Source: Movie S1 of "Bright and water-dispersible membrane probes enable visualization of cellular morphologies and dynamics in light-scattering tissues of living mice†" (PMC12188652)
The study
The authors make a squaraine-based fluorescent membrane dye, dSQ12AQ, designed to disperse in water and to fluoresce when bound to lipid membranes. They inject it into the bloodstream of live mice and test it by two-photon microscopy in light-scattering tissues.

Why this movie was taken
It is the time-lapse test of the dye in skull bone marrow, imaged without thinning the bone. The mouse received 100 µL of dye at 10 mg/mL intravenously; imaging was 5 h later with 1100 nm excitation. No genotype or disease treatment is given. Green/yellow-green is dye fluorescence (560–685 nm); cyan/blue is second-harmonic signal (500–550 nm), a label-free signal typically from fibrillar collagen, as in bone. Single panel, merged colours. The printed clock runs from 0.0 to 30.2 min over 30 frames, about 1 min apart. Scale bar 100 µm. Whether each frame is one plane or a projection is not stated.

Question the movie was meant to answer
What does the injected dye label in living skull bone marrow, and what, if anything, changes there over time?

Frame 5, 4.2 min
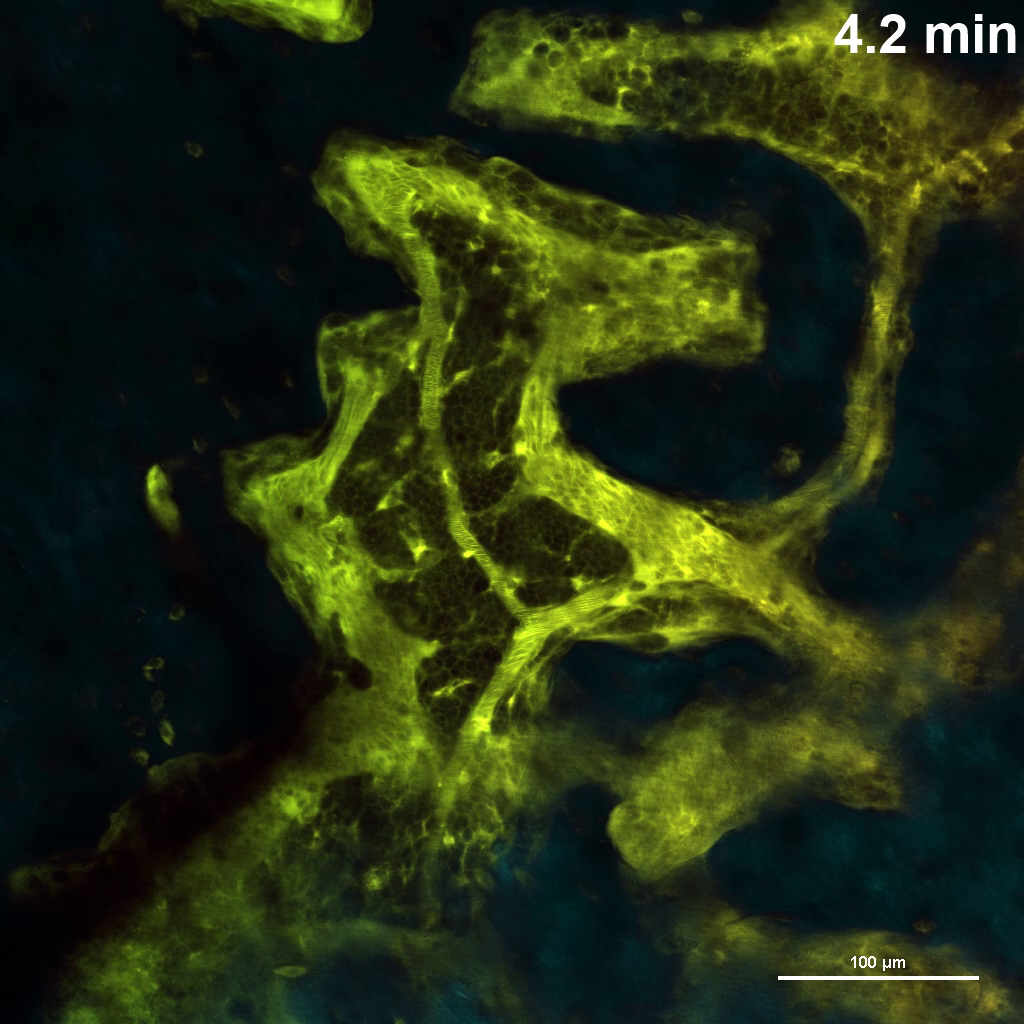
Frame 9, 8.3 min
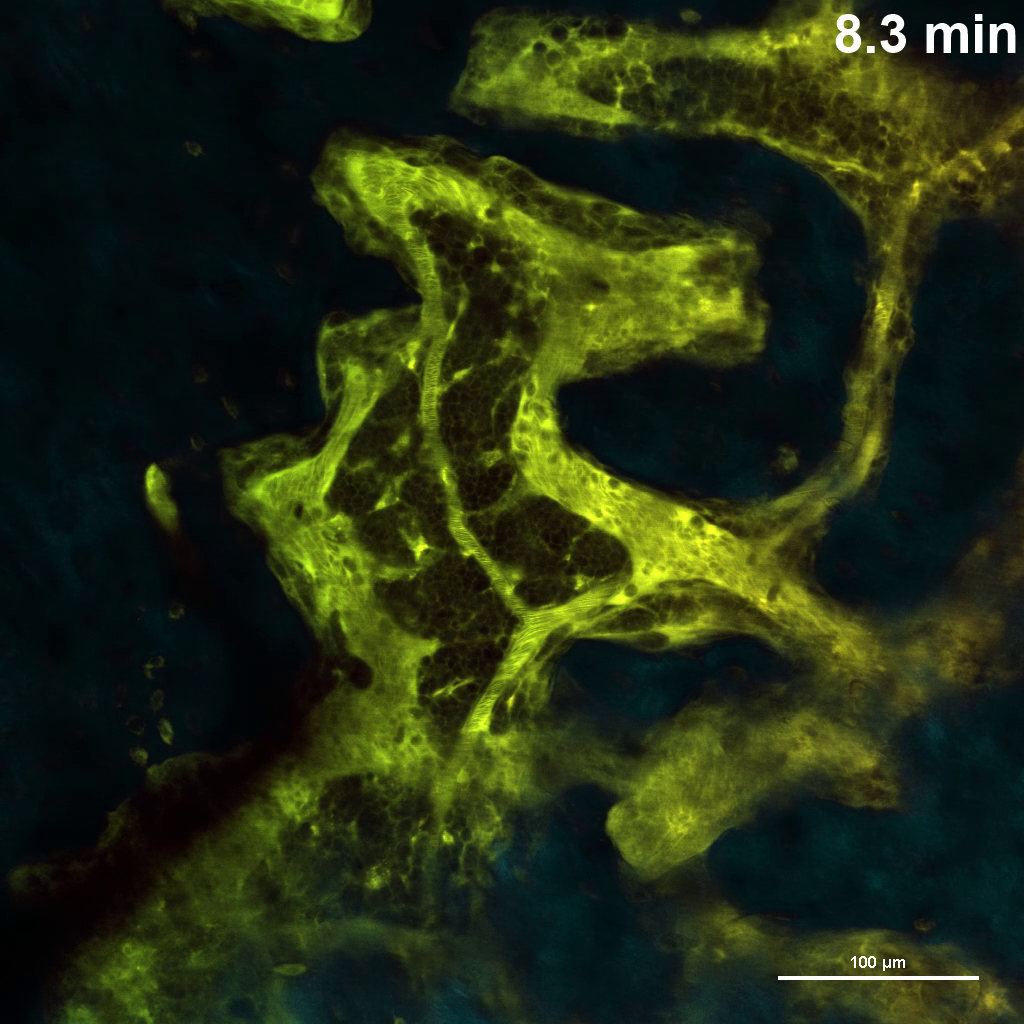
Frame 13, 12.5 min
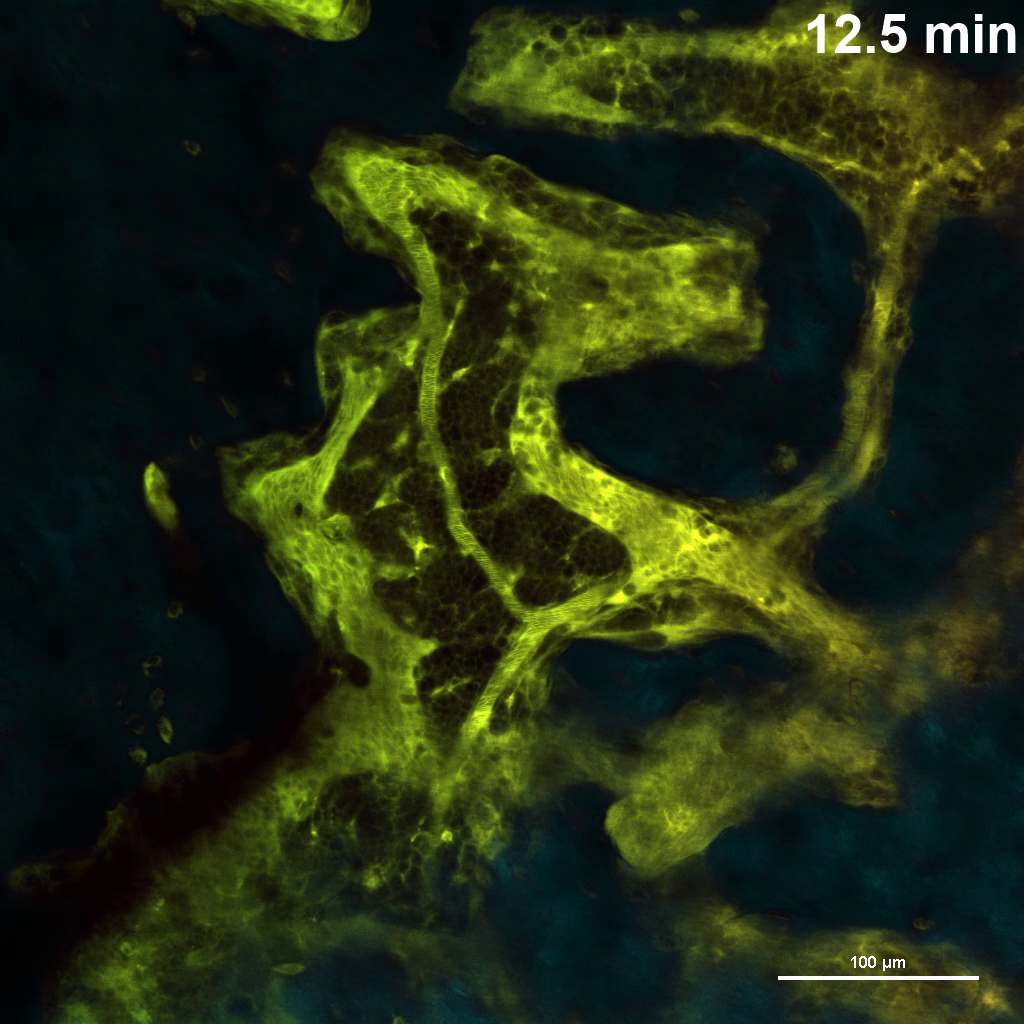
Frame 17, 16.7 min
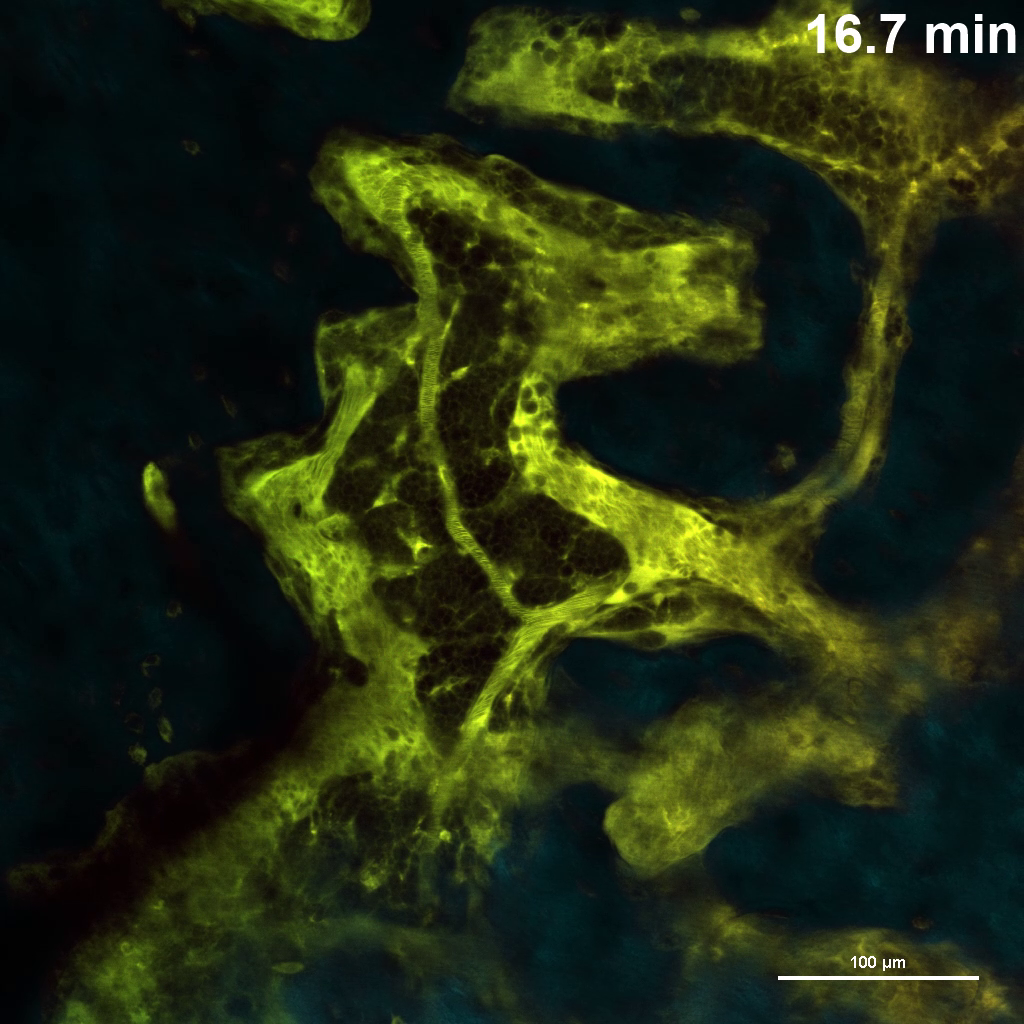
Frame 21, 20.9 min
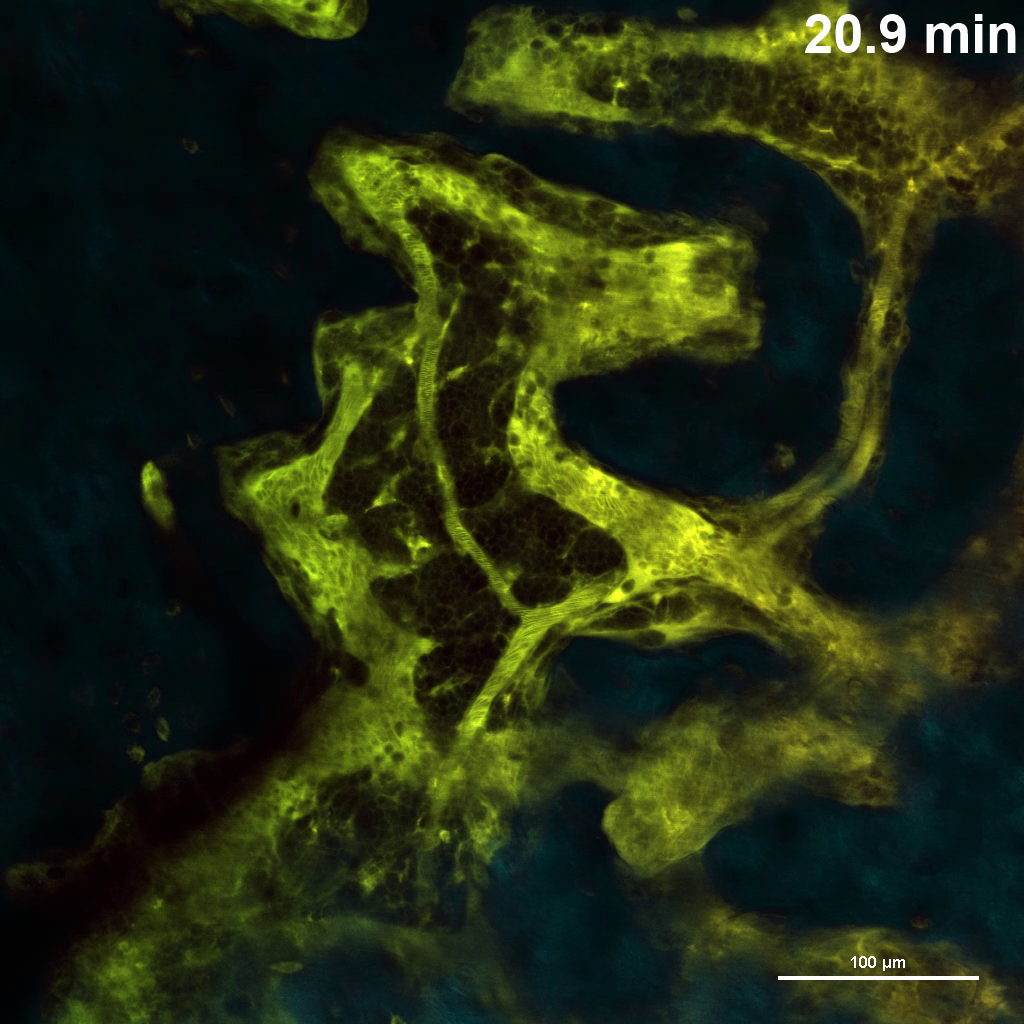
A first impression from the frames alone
Dye-excluding round cells, probably leukocytes, build up in one sinusoid neck, which goes from streaming blood to a packed cluster in about 10 minutes. Seen: in frames 1-2 the neck is mostly filled with lengthwise streaks. Single dark round cells appear from frames 3-4, several by frames 8-10, and a crowded group from frames 11-13. It persists to frame 30 as two or three files of closely packed cells with bright gaps. Some cells keep their place for many frames while neighbours change each minute. Established: flowing cells leave a field in seconds, and marrow sinusoids support leukocyte homing and egress. Inference: a local adhesive patch or low-flow pocket is retaining leukocytes. Other explanations are marrow cells entering the vessel at this site (egress), a response to laser plus dye, or a small focal change that reveals an existing wall layer. The start of crowding during imaging makes an imaging effect a serious alternative.

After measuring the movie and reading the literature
Blood cells pile up in bone-marrow vessels during imaging
During half an hour of imaging one living mouse's skull marrow, large round cells (probably white blood cells) packed into a narrow vessel neck that began with streaming blood and also became commoner in a wide vessel at another depth; the cause, whether slowing flow, surgery, dye, laser or sticking, was not tested.

What is untested comes first. No marker identifies the cells, no control separates laser, dye or surgery, and one frame a minute cannot tell a cell that stays from one replaced in the same place. All data come from one mouse.

The observation itself holds. In Movie S1 a narrow sinusoid neck begins with lengthwise streaks, the look of blood moving during a slow scan, and one or two dark cells. Cells then lodge there gradually. With frame labels shuffled, I counted 1, 2, 3, 3, 5, 7, 7, 7, 7, 8, 9 and 11 cells from frame 1 to 29; I had seen the neck in order before, so this is not a true blind. The automatic count rises from 0.8 to 3.6, with a nearly flat bright-blob control. Of 83 detections, 39 were re-found in place a minute later, but image correlation between frames does not rise: some cells stay while others exchange.

Movie S2 shows the same field and clock at another depth. Its neck is streaked, not packed, at time zero, which weakens the idea that an existing layer drifted into focus. Some drift is likely and the plane gap is unknown, so this is not excluded. S2's neck itself gains few cells.

S2 also shows a second vessel changing. In a wide sinusoid, the shuffled count goes from 4 to about 14, and strict dark blobs from 1.0 to 7.2 against 3.0 to 4.4 for the bright control. At a looser threshold that control rises too, and in the adjoining region both polarities rise, so contrast or slowing blood contributes. Only 2 of 8 regions clearly pass. The change is thus neither unique to the neck nor field-wide.

My reading, at about 55%, is that probable leukocytes are slowed or retained in these two vessels and pack where the lumen is narrow. Streak order falls in both, but packing alone could do this in the neck. The scalp and periosteum were removed and a large dye dose given, so an effect of the experiment is a serious candidate.

The paper reports slow and stationary large cells, calls them likely white cells, and marks one of each in Fig. 3b. Its graphical abstract shows a still. It does not report the rise or the packed neck. Leukocyte rolling and vascular retention are established; among opened papers, the source is nearest and the review PMC7683517 next. What is left as new is the time course in this neck. A leukocyte label, fast stacks and a field kept dark before viewing would decide it.

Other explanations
1. Imaging, dye or preparation as cause (about 45%; overlaps the claim above, which is silent on cause). For: rise during imaging, two vessels, scalp and periosteum removed, high dye dose. Against: most regions do not change. No dose, dark or dye-free control exists: untested.
2. Slower flow makes passing cells visible without real accumulation (about 25%). For: streak coherence falls in the S1 neck (0.49 to 0.34) and S2 lower-right (0.40 to 0.33) and fine texture rises; rising bright controls in S2 fit this. Against: packing and minutes-long persistence of some neck cells; coherence and texture go the other way in both upper boxes. The neck coherence fall could itself be produced by packing, so it is not independent. Speed was not measured.
3. Axial drift revealing an existing layer (about 12%). For: late S2 resembles early S1 less (0.421) than late S1 resembles early S2 (0.509), so drift towards the S2 plane is likely. Against: flat sharpness; the S2 neck is streaked, not packed, at time zero. Plane gap unknown; a layer between planes or on the far side is not excluded.
4. Marrow cells entering the vessel (about 7%). For: adjacent packed marrow. Against: no crossing seen, but one-minute sampling could miss it; a review calls steady-state neutrophil mobilization rarely captured.
5. Pure display or contrast artefact in the neck (below 5%): bright control nearly flat and cells directly visible.

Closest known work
Nearest opened: PMC12188652 (the source). Same: large slow or stationary cells in these vessels, read as white cells. New here: their rise over 30 min, and the packing of one neck.
PMC7683517 (opened, passages): review. Same: intravascularly retained neutrophils, calvarium imaging. Differs: clusters are around marrow vessels, retained pools mainly lung and liver; no packing during imaging. Its bibliography lists Saetzler 1997 on light-induced phototoxicity and adhesion of labelled leukocytes (title only, not opened).
PMC12625855 (opened, passages): adhesion-dependent migration of monocyte-lineage cells across marrow sinusoids under RANKL; not luminal packing.
PMC5343427 (opened, passages): waits a week after calvarial surgery to let inflammation subside; supports a preparation effect. It cites Mazo 1998 on progenitor rolling in marrow microvessels (PMC2212463 not available).
PMC8202015, PMC5735140, PMC6412148 (opened, passages): no equivalent found.

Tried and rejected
Focus drift as a full explanation: weakened, not excluded. The dark-mask drift projection was symmetrical (0.13, 0.14), so gives no direction. First blob counter marked vessel edges and missed neck cells; masked version still undercounts and marks some blood texture. A field-wide rise: rejected, since only 2 of 8 regions pass the polarity control. A patch unique to the neck: weakened by the S2 wide sinusoid. S2 lower-middle dropped as evidence (bright control rises too). Increasing persistence in the neck: not supported by frame-to-frame correlation. Larger-scale detector (sigma 6): S1 neck 0.2 to 1.6 and S2 lower-right 2.2 to 12.2 still rise, S2 neck 0.0 to 0.0, upper boxes fall. Egress: none seen. A check gave no output and was rerun as checks. Ten searches found no direct match; several returned mostly unrelated papers, so absence in print is weakly tested.

